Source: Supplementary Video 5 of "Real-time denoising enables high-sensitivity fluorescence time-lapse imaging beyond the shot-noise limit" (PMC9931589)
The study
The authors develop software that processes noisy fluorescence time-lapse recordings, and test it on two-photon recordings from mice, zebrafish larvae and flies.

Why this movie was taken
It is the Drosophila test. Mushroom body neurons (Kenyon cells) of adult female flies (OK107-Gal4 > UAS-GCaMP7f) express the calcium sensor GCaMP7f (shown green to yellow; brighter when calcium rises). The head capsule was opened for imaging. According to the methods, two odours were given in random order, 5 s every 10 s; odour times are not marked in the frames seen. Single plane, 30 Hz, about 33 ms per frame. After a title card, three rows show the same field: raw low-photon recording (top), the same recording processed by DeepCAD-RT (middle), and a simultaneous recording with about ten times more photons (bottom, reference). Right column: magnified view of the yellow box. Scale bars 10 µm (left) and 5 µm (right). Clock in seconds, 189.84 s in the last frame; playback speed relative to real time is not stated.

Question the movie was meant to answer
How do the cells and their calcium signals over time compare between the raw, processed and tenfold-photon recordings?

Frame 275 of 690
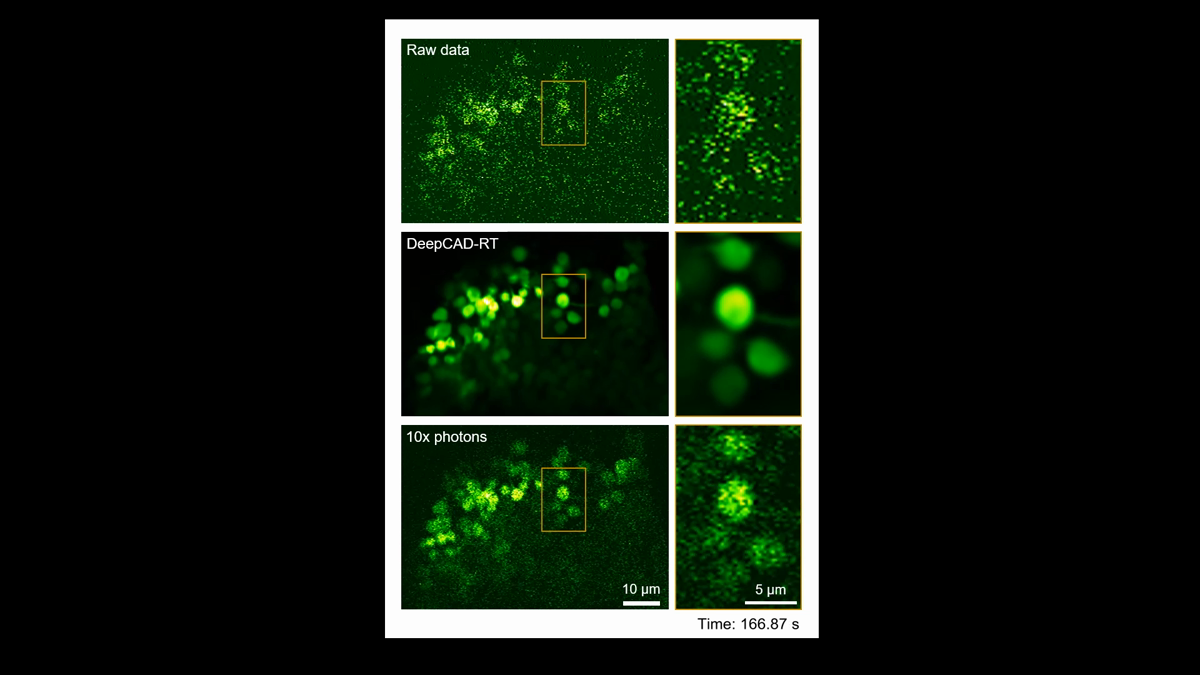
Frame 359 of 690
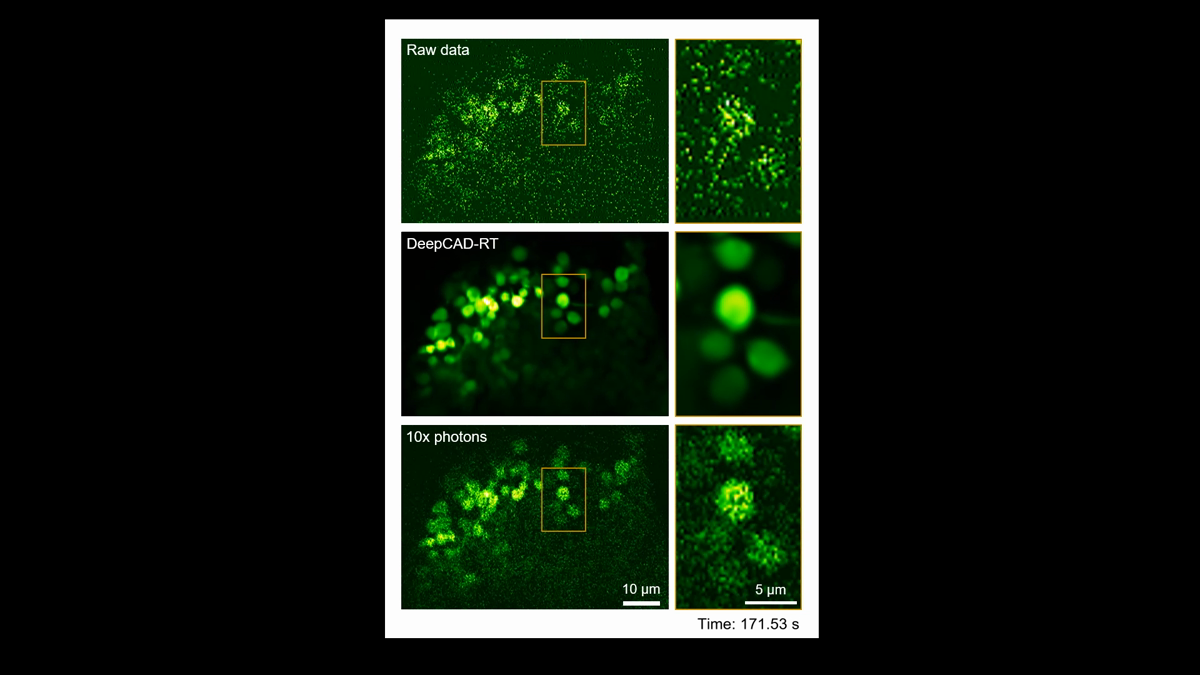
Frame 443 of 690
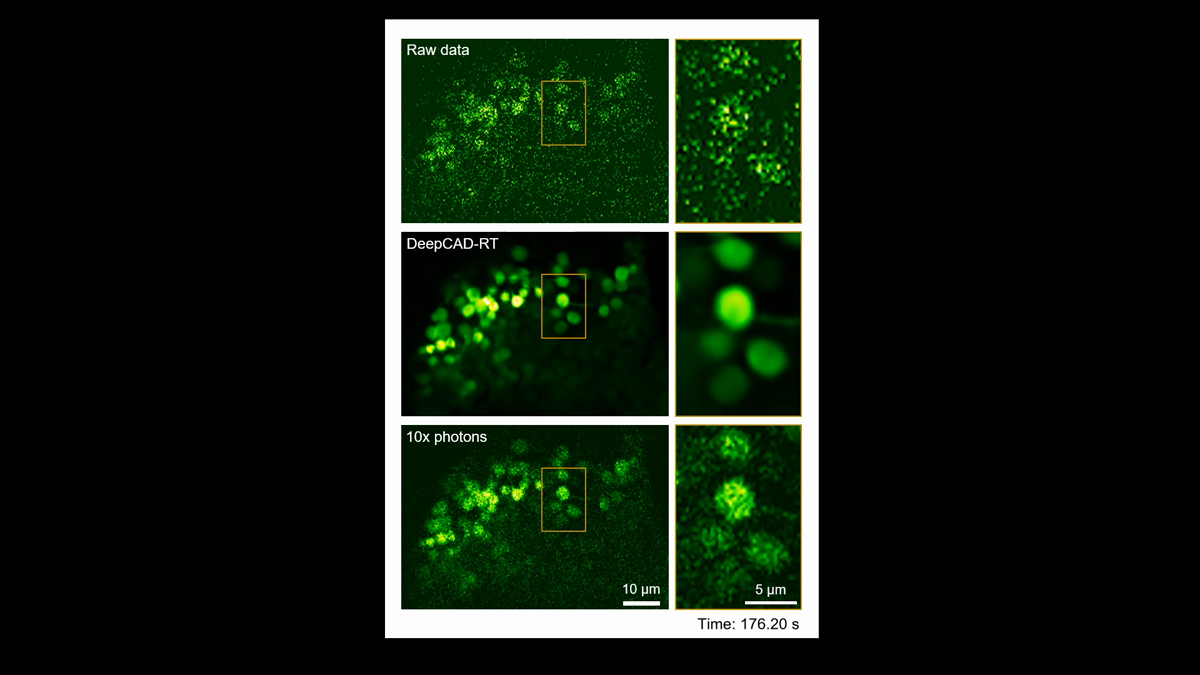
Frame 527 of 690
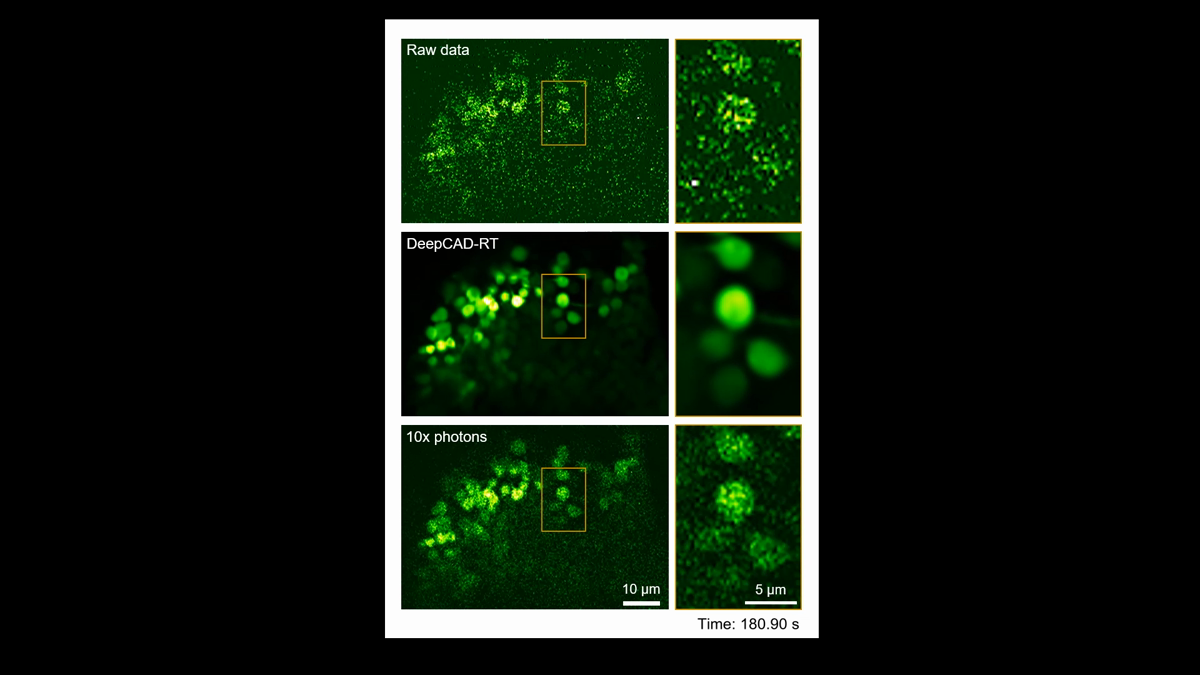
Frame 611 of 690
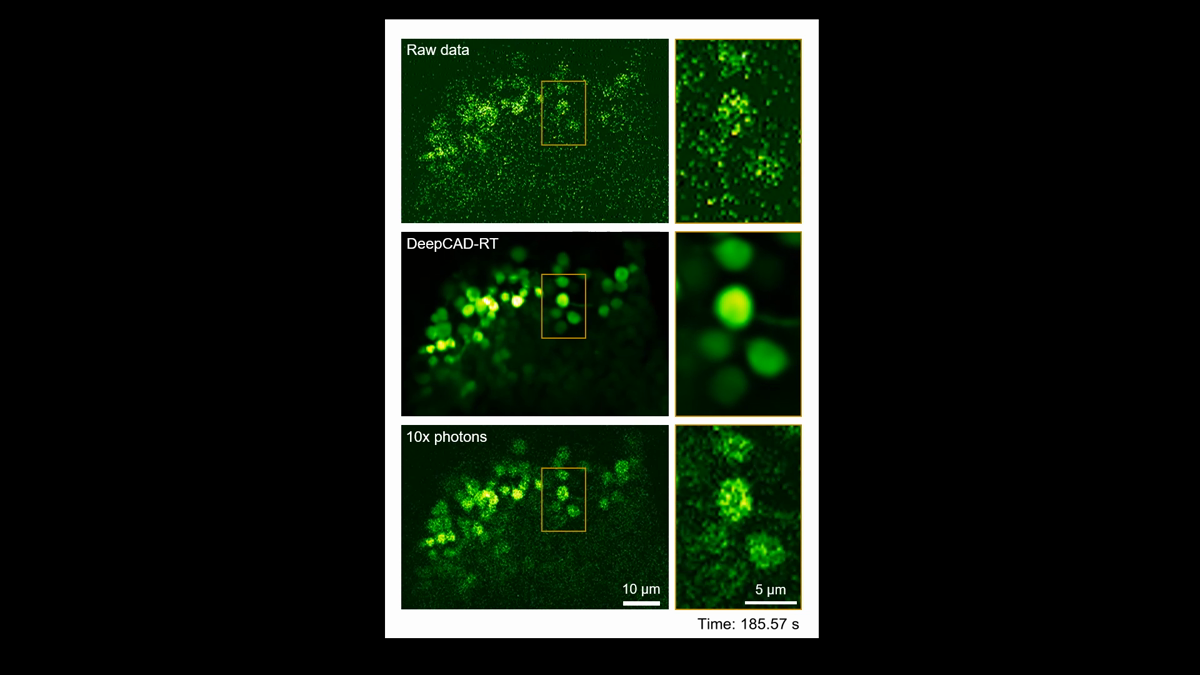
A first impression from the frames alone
Two bodies switch from nearly invisible to bright and never switch back. Seen: the inner body climbs from about 165 to 168.2 s and the outer one from about 169.8 to 171.3 s, in the processed view and the tenfold-photon reference. Both stay bright to 189.84 s through shared disturbances, while neighbours keep their ranking. Established: GCaMP7f decays in well under a second in other fly neurons (PMC10060165), and some Kenyon cell somata keep calcium raised for more than 20 s after odour (PMC5960692). Inference: calcium is held up by a plateau, continued firing, long-lasting odour after-activity or failing calcium extrusion. The movie gives the rises but not their cause.

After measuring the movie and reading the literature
Single fly memory-centre cells light up and stay lit
In one recording of a living fly's mushroom body, two cell-sized spots brighten from near background within one to four seconds and stay bright to the end of the clip, about 20 seconds, while their surroundings hardly change; a lasting calcium rise is more likely than a focus shift, but that was not tested directly and the cause cannot be told from the movie.

First, what could not be tested: there is no red channel, z-stack, odour log or later footage, so calcium is favoured here, not proved, and its cause is untested.

Kenyon cells normally fire sparsely, and a cell body that answers an odour usually brightens and fades. In this clip two cell-sized bodies, in one fly, brighten and do not fade.

The observation stands for 2 of 2 bodies. In the tenfold-photon view the outer body sits near background until ~169.5 s, rises with a 10-90% time of 1.3 s, and holds; the inner body rises more slowly, centred at 166.8 s. Raw and processed views agree in timing, so the denoiser did not make it. In a scan of the panel these are the two largest lasting steps, 109 and 50 counts against a background SD of 0.8. Neither returns towards baseline in the ~20 s left. A third, fainter body, missed by the first reader, starts at ~186.5 s but is followed only ~3 s. Several other cells ramp slowly.

Calcium or focus? Axial resolution is 3.5 µm, so a bulk focus shift should change neighbours. The surround changes by at most 1.8 counts during the rises, apart from 3.7 in a small disturbance just before the outer one, and a cell 4 µm away stays level outside disturbance peaks. At 159.4 s a shared disturbance brightens that neighbour by about a quarter but not the still-dark outer body; after its rise, 5 of 5 disturbances brighten it. That is one pre-rise event, and the test does not help for the inner body. Against my reading, the outer increment is broad before it is sharp and shifts ~0.4 µm, and 2 of 3 onsets overlap a disturbance. I leave focus or local movement at ~25%.

The cause is open. Prolonged calcium in Kenyon cell bodies, beyond 20 s after odour, is published (PMC5960692). Fly GCaMP7f half-decay is 277 ms in another neuron, so the sensor alone is unlikely to hold the signal. Damage or failing extrusion would also give a one-way turn-on.

The paper's passages I read neither trace nor mention the bodies. Fig. 2f shows, without comment, another cell absent at 17.87 s and bright later in the same recording; it also hints at slow drift. In zebrafish Video 3, 8 of 40 large steps persist, so holding is not unique.

Verdict: real, probably calcium, a new example of a known kind, of modest interest. Decisive next step: the full recording with its odour log.

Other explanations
1. Focus drift, or local sliding of a cell into the plane (~25%). For: broad-then-sharp outer increment with ~0.4 µm shift; slow opposite ramps; outer onset at a small disturbance; in Fig. 2f the central boxed cell looks smaller and a lower cell fainter from 17.87 to 273 s. Against: level surround and 4 µm neighbour; axial FWHM 3.5 µm; outer body unresponsive to the 159.4 s disturbance. Movement of one cell alone is not excluded.

2. Denoising, display or splice artefact (<3%). Against: raw and 10x agree; green channel alone gives the same result; no repeated frames (smallest difference 12.1, median 13.4).

3. Prolonged odour-evoked somatic calcium (a cause, untested). For: reported to outlast 20 s after odour. Against: no ordinary phasic odour response evident in the 18 regions traced. Onsets near 164.5-165, 169.3-169.8 and 186.5 s, ~5 and ~17 s apart, can neither be tied to nor separated from the 5 s/10 s odour schedule.

4. Failing calcium extrusion or damage (a cause, untested). For: no return in the clip; opened head; many cells already bright (normal baseline unknown). Against: no swelling or blebbing seen; plateau falls ~10% (outer) and ~7% (inner), which may be bleaching or real decay.

5. Plateau potential or continued firing (a cause, untested). jGCaMP7f half-decay is 277 ms in fly L2 neurons, so the sensor alone is unlikely to account for the hold, though somatic decay may be slower (inference).

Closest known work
Nearest: PMC5960692 (opened): GCaMP in Drosophila Kenyon cell somata, prolonged responses, many outlasting the 20 s post-odour recording. Same: cell type, somatic place, time scale. Different: locked to known 10 s odour pulses. Left as new: only that 2 bodies start near background, turn on at different times not tied to a known odour and hold ~20 s; odour locking may simply be unseen here.
- PMC10060165 (opened): jGCaMP7f half-rise 128 ms, half-decay 277 ms in fly L2 dendrites; another compartment.
- PMC12487611 (opened): plateau-like depolarisations (>100 ms, transient) in Kenyon cells expressing an ectopic sodium channel, not in controls. Far shorter.
- PMC8846588 (opened): opened-cuticle brains degenerate after hours; recommended 2P power ~15 mW. Context for damage only.
- PMC7787663 (abstract only): minutes-long changes in female behaviour driven by pC1d/e neurons; different cells.

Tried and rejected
- Phase correlation for drift returned exact zeros: not trusted, as static text and box lie in the region. A second attempt failed on an argument. Gradient regression gave shifts under 0.1 px, global and in-plane only.
- Gaussian widths of early increments can be biased by low amplitude; replaced by bootstrap annulus/core ratios. Early outer broadening survives, which goes against my reading; raw cannot decide.
- Display nonlinearity as cause of the sharpening: green-only gives the same ratios.
- Odour locking: not testable without the log.
- Disturbances and onsets: 2 of 3 onsets (outer, third) overlap a disturbance, inner does not; too few to test.
- Not run: counting segmented neighbours that step at each onset; predicting the bodies from movement modes.
- Searches for a one-way somatic turn-on, photodamage calcium or dying Kenyon cells found no direct match in titles and abstracts.

